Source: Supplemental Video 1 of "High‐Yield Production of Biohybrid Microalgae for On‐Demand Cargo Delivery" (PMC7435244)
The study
The authors coat the single-celled, biflagellated green alga Chlamydomonas reinhardtii (about 10 µm across) with the polymer chitosan and chitosan-coated iron oxide nanoparticles, to make microswimmers that could carry drugs. They test coating, motility, response to light and light-triggered drug release.

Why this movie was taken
It is the uncoated (bare) reference for the 2D motility analysis. Wild-type cells (CC-125, mt+) are in TAP medium; motility recordings were made in microfluidic channels 350 µm high and 2 mm wide, treated with Pluronic to limit sticking. One greyscale, transmitted-light-type view with no fluorescent marker; cells can lie in or out of focus. The label says "Real time"; no clock is printed and the frame interval is not given. About half of the file's frames are duplicates. Scale bar 100 µm. The identification rests on the file caption; no label in the frames names the treatment.

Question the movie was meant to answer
How do uncoated cells behave in the medium: do they move, how fast and along what paths, and do all cells behave alike?

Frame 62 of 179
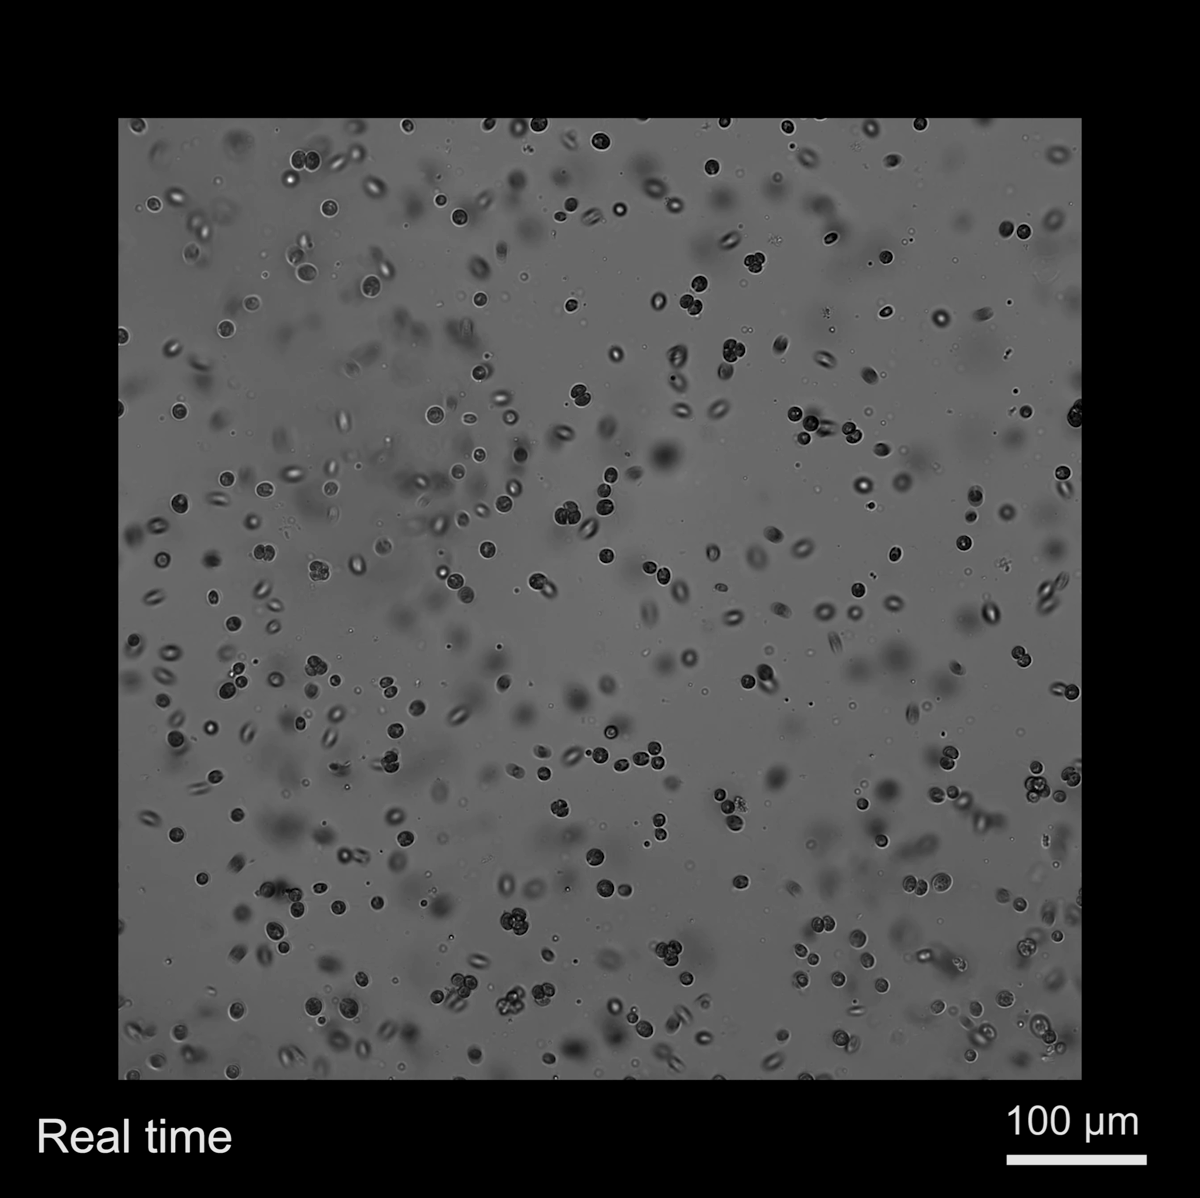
Each dark body is a *Chlamydomonas reinhardtii* cell, roughly 10 µm across, whose single cup-shaped chloroplast and dense cytoplasm absorb and refract the transmitted light. Two anterior flagella, not resolved here, normally drive it: dynein motors slide microtubule doublets to bend them in a breaststroke about 50 times a second, pulling the cell forward. At this scale viscosity abolishes coasting, so movement requires continuous beating. From other work, wild-type cells swim at around 100 µm/s, rolling on their axis along helical paths, with turns when the two flagella lose synchrony. This uncoated population sets the baseline against which any cost of the chitosan and particle coating can be judged.

The culture is dense and already mixed. Many cells are single, some round and sharply focused, others oval and blurred at other depths, as expected of a suspension filling a deep channel. Others form pairs, compact fours and larger clumps. The tight groups are probably daughters not yet released from the mother wall after multiple fission, though simple adhesion could look the same. Sharp, round cells may have settled on one surface, and the ovals may be swimmers, but one frame cannot show who is moving; displacement in later frames will.

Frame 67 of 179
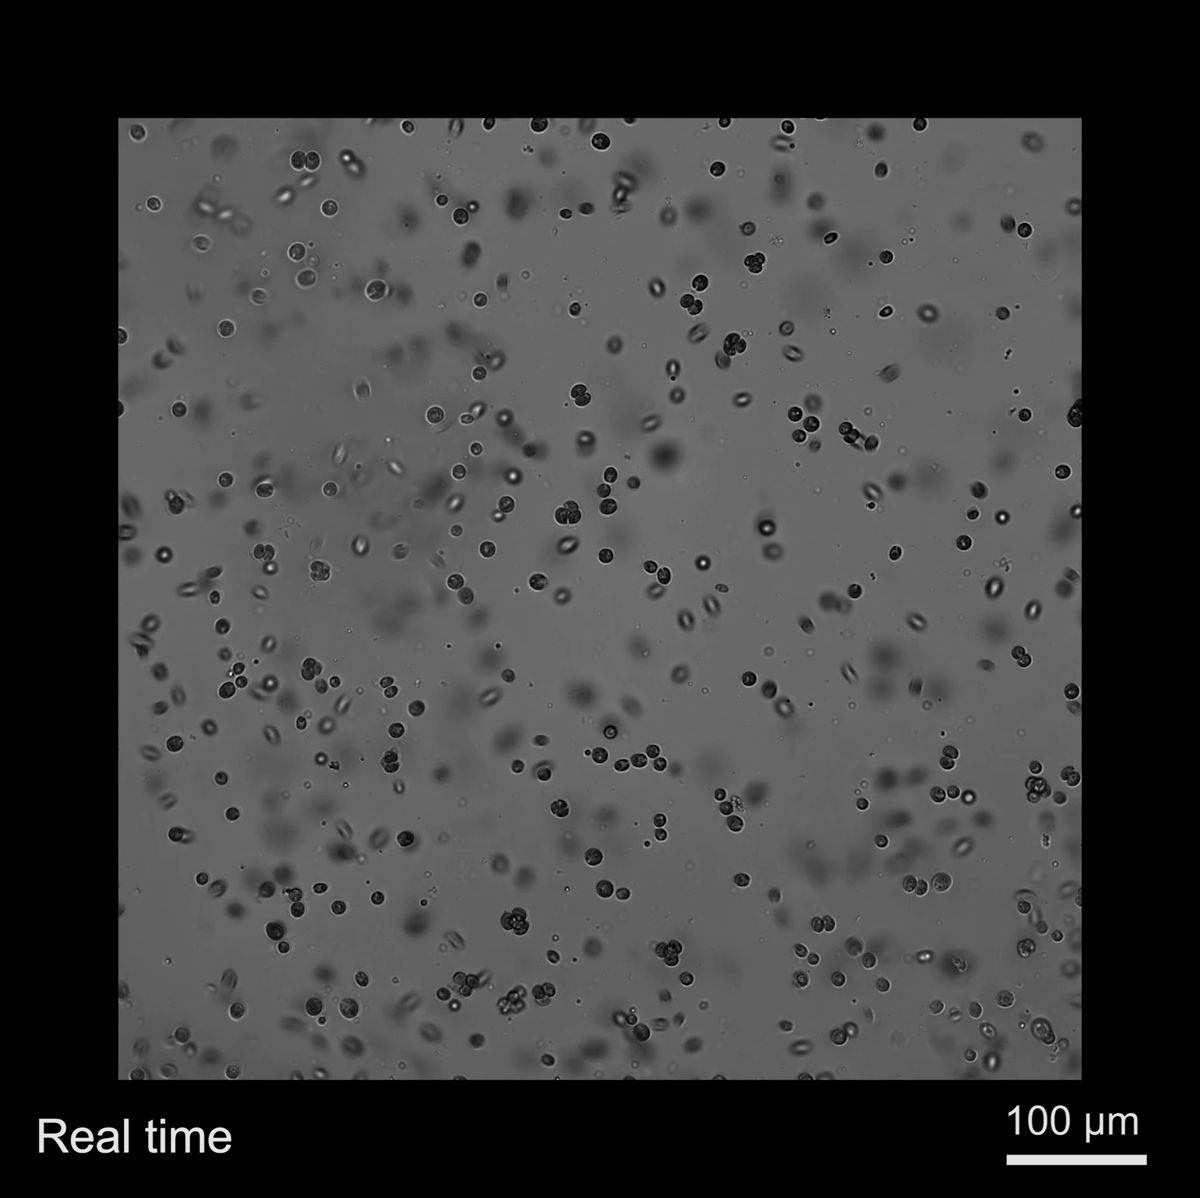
The population splits into swimmers and cells that barely move, answering the question left open by the first frame. Most of the clear swimmers are oval and out of focus. Three followed individually in the left half of the channel view each travelled about 25 µm, two to three body lengths, along nearly straight paths and in similar-sized steps. One passes a stationary round cell without stopping. A few rounder cells also travel, about 12 to 17 µm, so outline alone does not mark a swimmer: an oval body seen end-on would look round. They head in different directions while their neighbours stay put, so bulk flow cannot explain the movement, and flagellar propulsion is the likely cause. Without a stated frame interval, this gives no measured speed.

Most round, sharply focused singles and compact groups hold position, probably settled on a channel surface or without effective flagella. The division is not absolute: one sharp single creeps about 8 µm, and a small cluster shifts and turns slightly. Weak flagellar beating or currents from passing swimmers could do either. The groups' immobility fits daughters still enclosed by the mother wall, but equally fits adhesion.

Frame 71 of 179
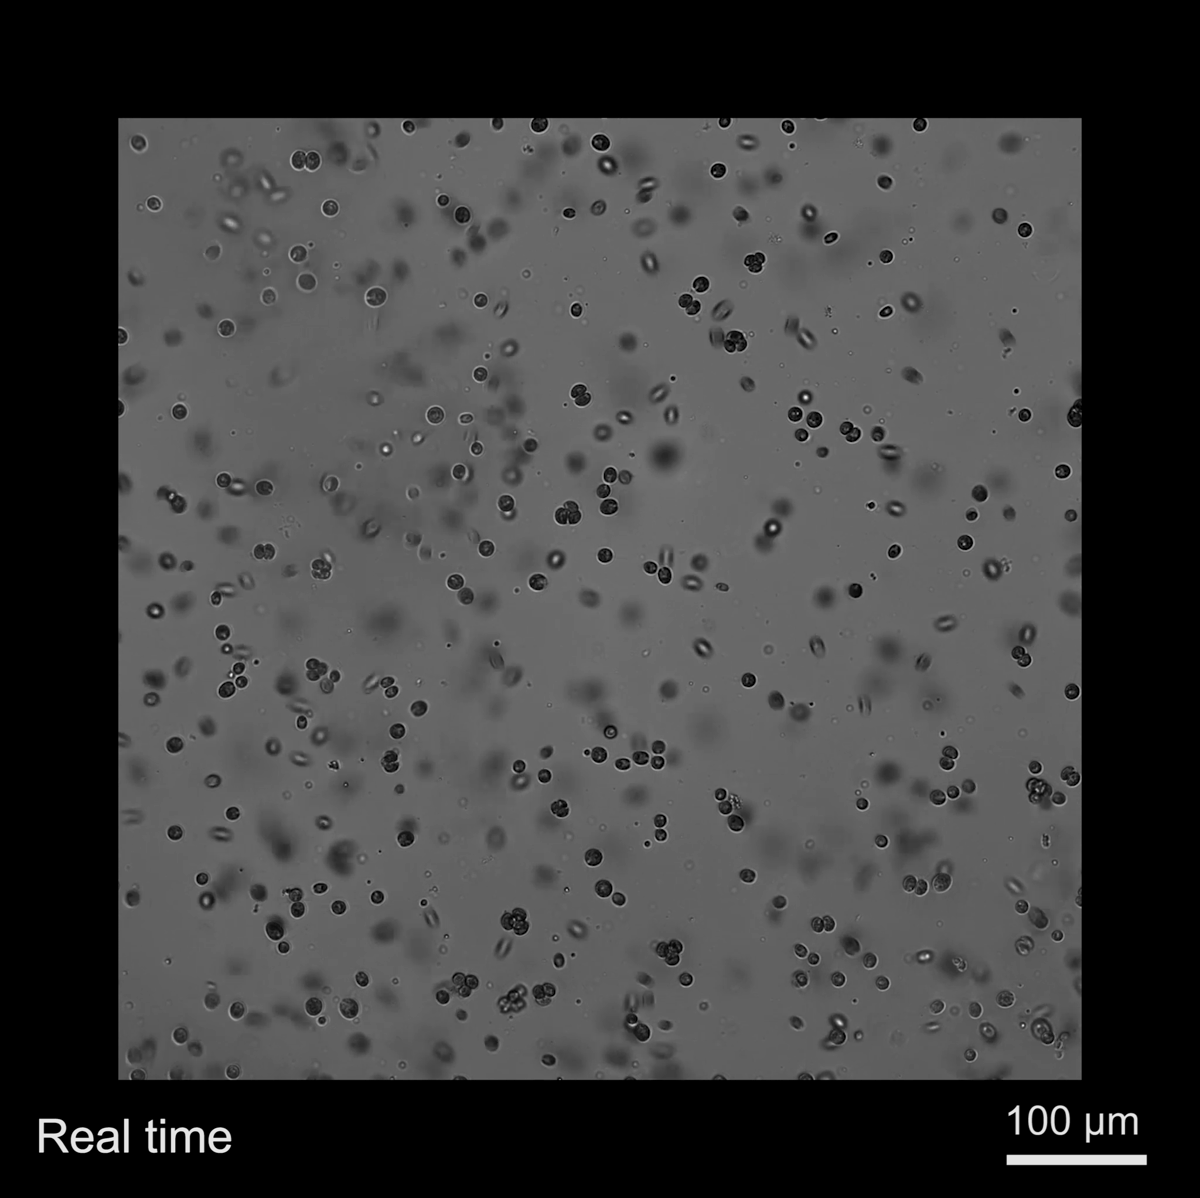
The swimmers keep going at a steady pace but do not all cover the same ground. One cell, which overlapped a stationary round cell at the last note, has separated and travelled about 25 µm straight away from it, leaving that cell in place. They were probably never attached, only stacked at different depths. A second covers a similar distance toward a settled pair, while two others manage only about 13 to 15 µm along nearly straight paths. The slower ones may beat less strongly, or may be swimming obliquely through the deep channel, where a flat projection hides part of the path. Only three new images separate these moments, because about one frame in three is a repeat. That would fit a recording of 20 images per second shown in real time at 30; if so, the faster cells swim at about 165 µm/s, within the 80 to 200 µm/s reported for the species (PMC7006616), but this frame rate is assumed.

Most pairs and fours still hold position, though one small cluster keeps turning slightly. A few sharply focused singles shift 5 to 7 µm, so weak beating, partial tethering or stirring by neighbours all remain possible.

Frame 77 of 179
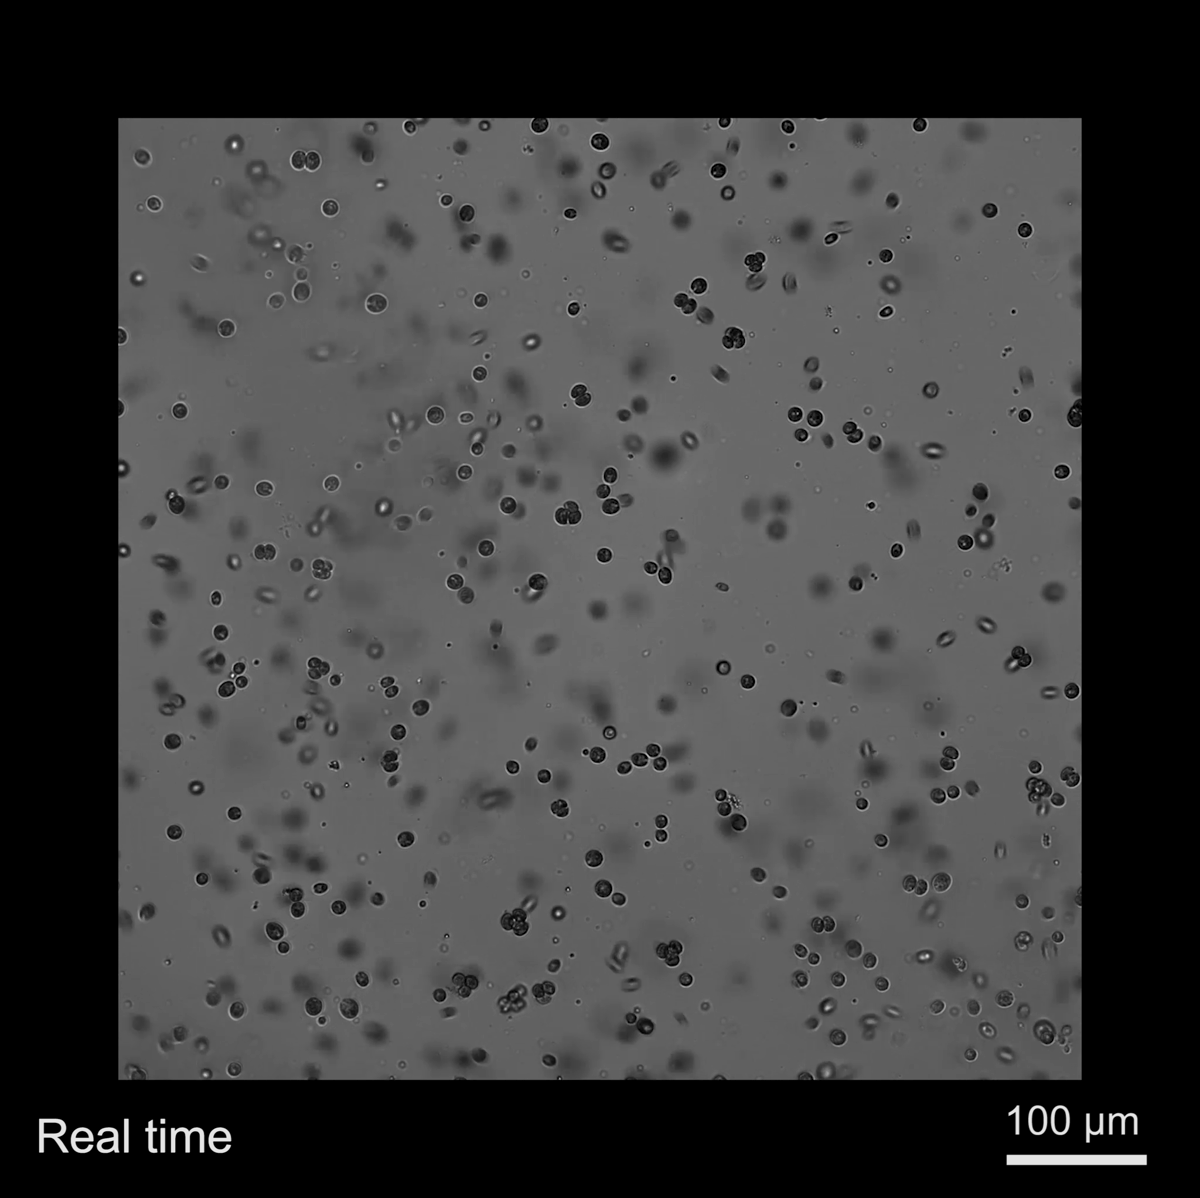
The swimmers share one interval but cover ground at very different rates, and part of that spread now looks three-dimensional. In the lower left, an oval cell travels about 34 µm along a nearly straight path, while a round cell nearby advances steadily by only about 12 µm. Two other swimmers cover roughly 18 to 20 µm and change from oval to rounder, ringed outlines, probably by tilting toward the viewing axis or changing depth. To the right, a blurred cell comes into focus while shifting about 10 µm, supporting movement between depths, although weaker flagellar beating could still slow some cells.

One swimmer moves over a settled cell without displacing it, suggesting they lie at different depths rather than sticking. Most compact groups stay put, with only slight turning in one, so a non-travelling fraction belongs to the uncoated baseline.

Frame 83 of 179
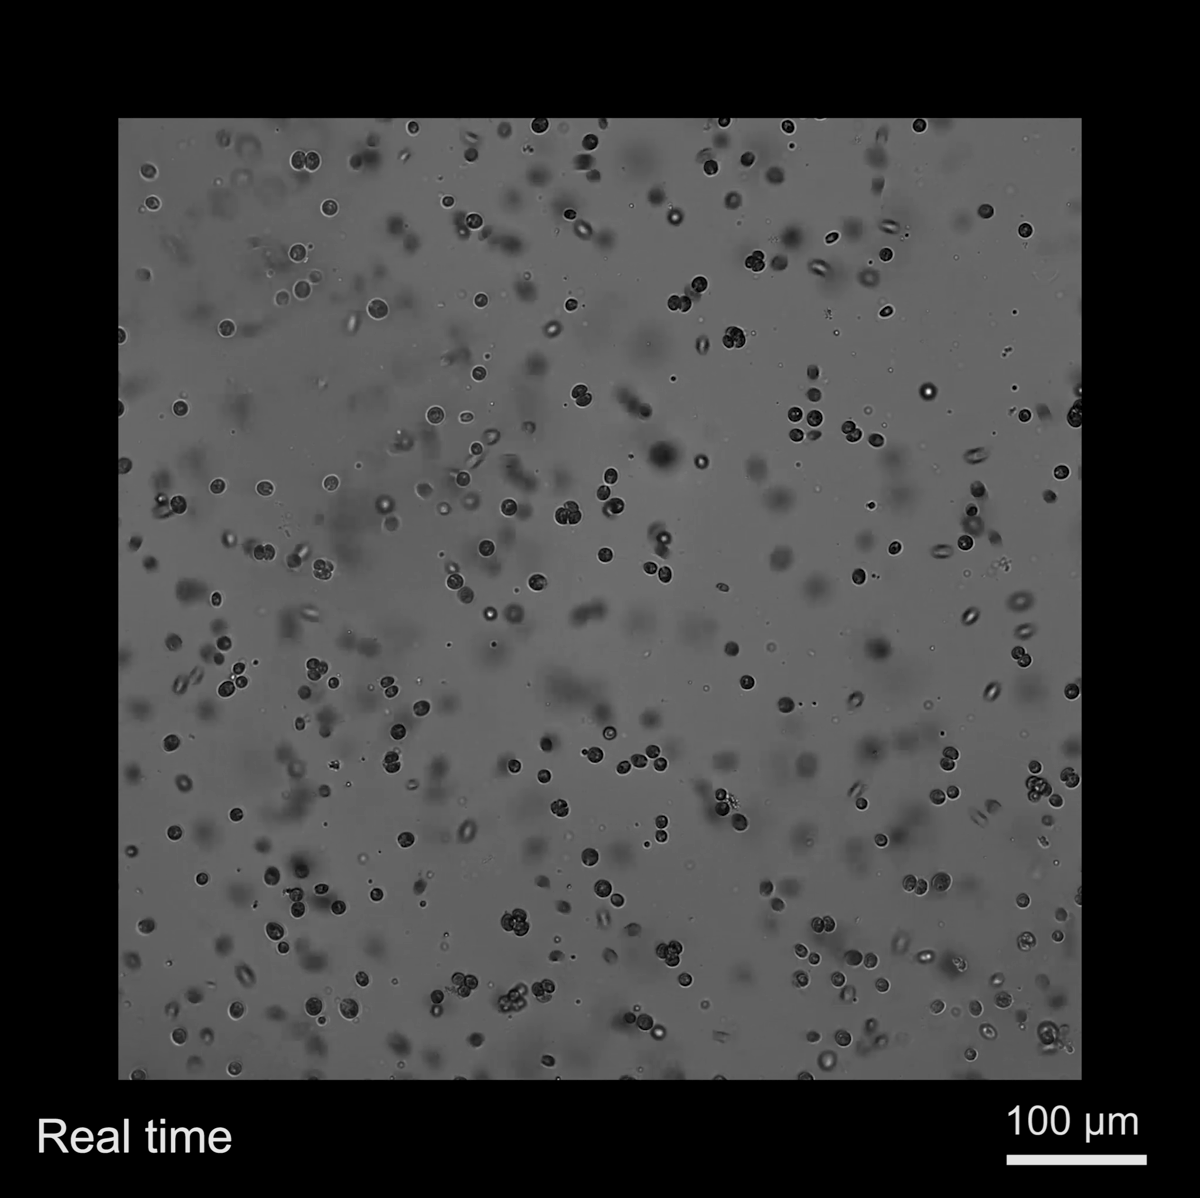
The swimmers now show steering as well as propulsion. In the lower-left cell-rich area, one oval cell travels about 30 µm along a curve, and its long axis swings round with the new heading. This suggests it is turning actively rather than being swept sideways. Unequal force from its two flagella probably bends the path, although an arc this short could also be part of the helix *Chlamydomonas* normally follows as it rolls. A second oval cell nearby covers a similar distance almost straight, and an oval cell to the right also advances about 31 µm.

The slower round, ringed cell near them moves only about 9 µm and takes on an oval outline, which supports tilt out of the plane. Another, on the right, barely shifts but develops a bright centre, probably by moving through focus. Thus low in-plane displacement need not mean weak beating. Most sharply focused pairs and clumps remain in place, so the mobile and non-travelling fractions persist.

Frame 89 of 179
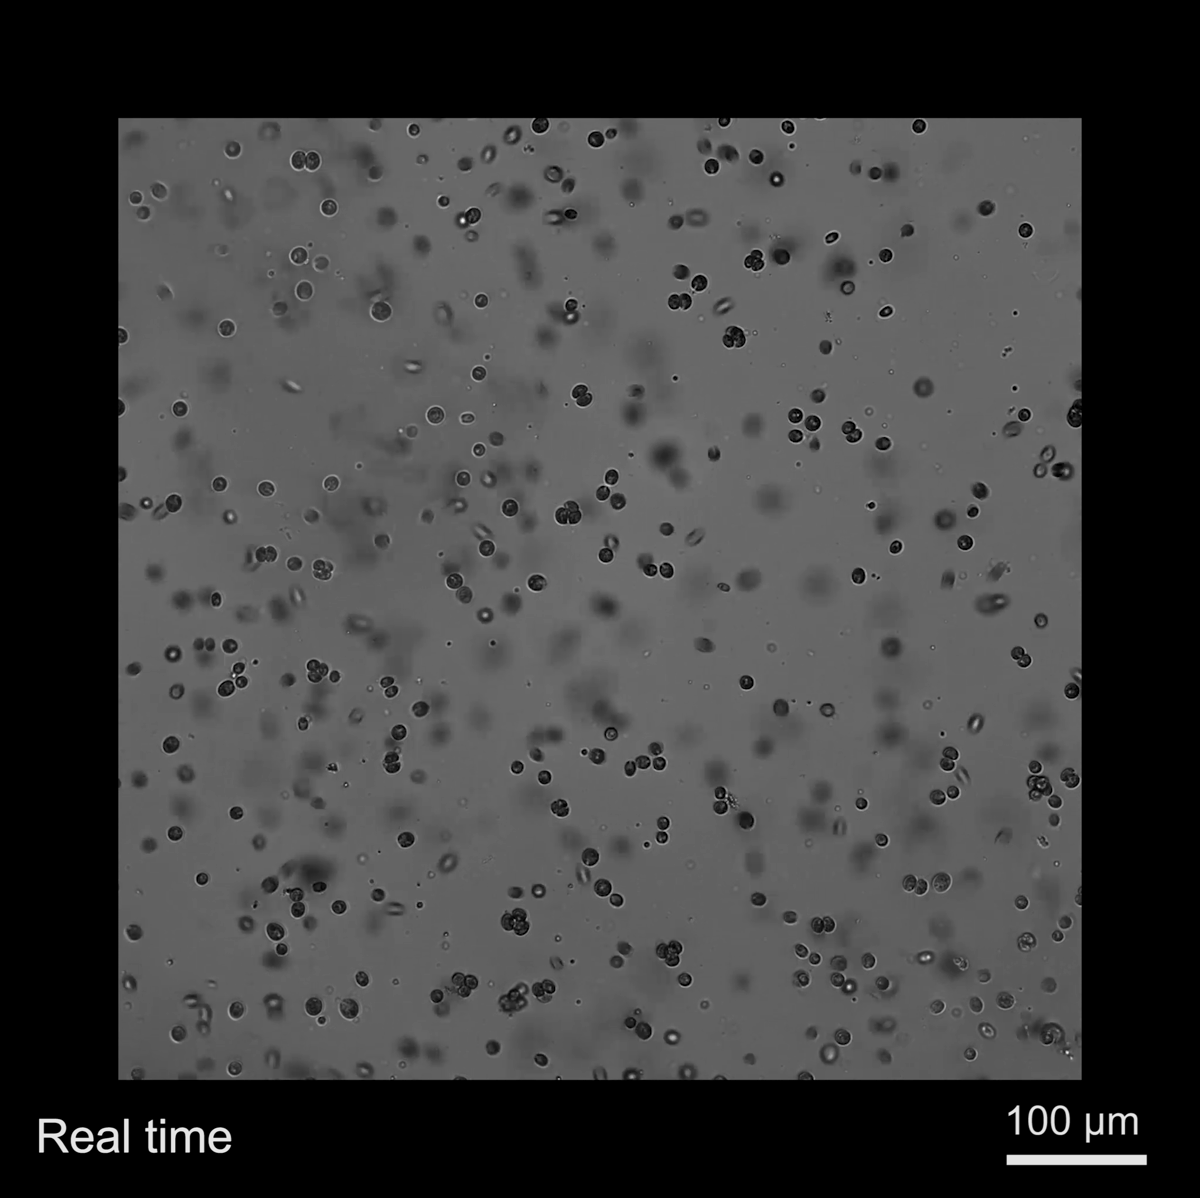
The swimmers disperse independently while the settled cells stay put. Near the middle of the channel view, what looked like a blurred clump with one bright-centred cell separates into at least three individuals heading different ways, one of them moving about 20 µm. They were probably swimmers stacked at different depths, so not every apparent group in this culture is unreleased daughters or adhered cells. The sharp pair beside them keeps its place. Farther right, two swimmers converge until their outlines overlap, which projection alone could explain.

Two cells closer to the centre strengthen the tilt explanation. One goes from round to oval as its steps lengthen, from about 2 to 6.5 µm per new image, while the other goes from oval to a round, ringed outline as its steps shorten. Each covers about 20 µm overall. Turning the body into or out of the viewed plane would do this, without any change in flagellar beating. The first cell's lengthening survives when repeated frames are set aside, so it is not a playback effect, but a real speed change remains possible.

